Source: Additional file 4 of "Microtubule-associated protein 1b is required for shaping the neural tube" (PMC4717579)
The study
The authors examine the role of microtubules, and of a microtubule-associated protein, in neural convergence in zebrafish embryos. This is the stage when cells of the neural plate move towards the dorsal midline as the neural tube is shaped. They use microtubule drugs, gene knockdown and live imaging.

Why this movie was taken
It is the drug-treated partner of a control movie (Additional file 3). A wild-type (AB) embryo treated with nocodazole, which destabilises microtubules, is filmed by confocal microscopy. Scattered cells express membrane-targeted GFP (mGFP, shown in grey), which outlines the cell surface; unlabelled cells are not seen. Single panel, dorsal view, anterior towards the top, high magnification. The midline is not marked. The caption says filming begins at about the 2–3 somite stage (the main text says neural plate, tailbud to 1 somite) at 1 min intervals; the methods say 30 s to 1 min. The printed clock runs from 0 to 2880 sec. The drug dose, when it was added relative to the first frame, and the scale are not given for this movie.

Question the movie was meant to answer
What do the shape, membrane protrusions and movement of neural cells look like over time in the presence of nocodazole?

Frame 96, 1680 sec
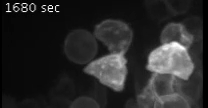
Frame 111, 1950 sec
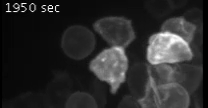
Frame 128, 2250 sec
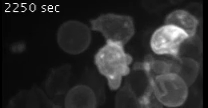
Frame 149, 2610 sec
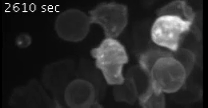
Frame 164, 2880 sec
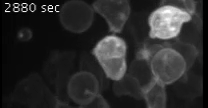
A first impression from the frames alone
A tail becomes half the cell, and a smooth dark compartment, possibly the nucleus, seems to move into it without normal microtubules. Seen: at 2040-2370 sec a narrow posterior lobe persists with a bright spot at its base, while brief bulges come and go on the flanks. At 2190 sec a dark rounded area lies in the main body, anterior to the spot. From 2460-2520 sec the lobe widens and the dark area lies nearer the tail. By 2610-2880 sec a smooth, darker region fills the posterior half, sharply bounded from the spotted anterior half. Inference: cortical contraction may push cytoplasm and the nucleus into one stabilised lobe, resembling pressure-driven stable-bleb movement. The late line would then be the nuclear edge or old cortex, not cytokinesis. Most nuclear positioning models rely on microtubules, so an actomyosin-driven transfer would be notable. The notes describe the lobe and the line but do not link them.

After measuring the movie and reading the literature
A bleb-like tail grows into a cell's rear
In one zebrafish neural cell treated with a microtubule drug, a single bleb-like tail lasts and swells to more than a third of the cell outline while the total outline stays about the same, but nothing shows that the dim area inside it is a nucleus that moved there.

The deciding tests cannot be run here: there is no nuclear marker, z-stack, myosin inhibition or second nocodazole movie. What follows concerns one cell, of about seven labelled cells that can be followed by eye, in one embryo.

In that cell a single posterior tail persists while other bulges come and go. It then widens: 8 px from its tip it measures 12-13 px in most of frames 120-137 and mostly 18-23 px from frame 147. The region behind the late line is 33-44% of the outline. Projected area stays near 1,050-1,200 px, so contents were probably redistributed; volume was not measured. The late line is real, a straight step of 16-32 grey levels in 11 of 11 frames measured.

The nuclear transfer is not established. The early dark patch is no stronger than gaps between spots earlier in the same cell (0.14-0.26 against 0.13-0.26), and it is lost in frames 130-139. The tail was already dim before it grew (93-108 against 124-134 in the body), and the late lobe has the same mean, 98-106. The simplest account is that the dark compartment is the lobe, bordered by brighter anterior membrane.

Some measurements speak against that account. In a profile anchored at the tail tip, the dim zone jumps from 8-12 px to 19 px in one 30 s step, and the dim minimum shifts from 19-23 px to 11-16 px from the tip. An oval dark area is visible at frames 140-145. A nucleus entering the lobe would give these too. The test therefore does not decide, and nuclear entry keeps about one chance in four. In image coordinates the patch hardly moves, so the outline may instead have shifted around it.

One other bright cell develops a similar compartment that darkens from 142 to 45 and becomes a notch. Such a border is thus not proof of a nucleus. Division is unlikely, with no rounding or furrow.

Three undrugged movies show no clear equivalent in sampled frames, which does not test replication. The paper reports rounded cells with randomised protrusions and, in the parts read, not this event; Fig. 3 and Fig. S2 add fixed cells and disorganised microtubules.

The nearest known result is zebrafish retinal nuclei moving without microtubules through myosin II. Stable blebs in zebrafish progenitors and nocodazole-driven, Rho-dependent blebbing are also known. What remains new is at most one example in the neural plate, with its cause untested.

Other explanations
1) Nucleus moves into the lobe (first reader), about 25%. For: minimum shifts from 19-23 to 11-16 px from the tip; oval at 140-145; microtubule-free nuclear movement is known in fish neuroepithelium. Against: patch lost in 130-139, area at most 61 then up to 187 px; early contrast ordinary for this cell; straight edge.
2) Nucleus nearly stationary while the outline shifts around it, about 10%. For: rows 66-70 throughout. Against: identity unknown, and the field moves too (round neighbour row 41 to 16).
3) Unlabelled neighbour, or change of optical depth, as the sole cause, about 10%. For: in 1 other bright cell a similar compartment falls from 142 at frame 96 to 101 at 113 and 45 at 127 (body 161, 169, 151) and becomes a notch (points hand-placed). Against: the left lobe stays near 100 with a labelled rim to frame 164.
4) Cytokinesis or two overlapping cells, under 5%. For: the line, with a bright ridge at 164 (147 against about 91). Against: no prior rounding or furrow, area constant.
5) Compression or display artefact, under 1%: line in 11 of 11 frames.

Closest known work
Nearest: PMC2791877 (opened). Zebrafish retinal neuroepithelial nuclei keep moving when Colcemide removes microtubules and are greatly slowed when myosin II is inhibited. Same: microtubule-independent, actomyosin-driven nuclear movement in fish neural progenitors. Differs: nuclear marker, retina, later stage, no bleb. Left as new, if the nucleus were proved: entry into a bleb-like lobe of a neural plate cell.
PMC4328143 (opened by keyword): stable-bleb conversion of zebrafish progenitors by contractility; names microtubule-disassembly activation of Rho/ROCK as a possible trigger. Left as new: a single neural plate example.
PMC2808253 (opened by keyword): nocodazole activates RhoA and causes ROCK-dependent blebbing in cultured T cells.
PMC6391022 (opened by keyword): zebrafish germ-cell blebs fill by redistribution at constant volume; here only projected area was measured.
PMC3972233 (opened by keyword): nocodazole lowers the share of glioma cells with oscillating nuclei or bodies.
PMC2938347 (abstract only): microtubule inhibitors induce protrusion in goat oocytes through actomyosin.

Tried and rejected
Tracking a nucleus by dark blobs: early patch no stronger than ordinary gaps in this cell, lost in 130-139. First darkest-disc tracker jumped between tips and lumen; not used. Tip-anchored profile, added as the missing test between lobe growth and transfer: mixed, did not separate them. Right-cell minimum intensity was confounded by background and replaced by hand-placed points. Sister-cell or mitosis reading rejected. No repeat in sampled frames of the undrugged movies. Not possible from these files: nuclear marker, z-stack, myosin inhibition, drug replicate, true volume, micrometres.

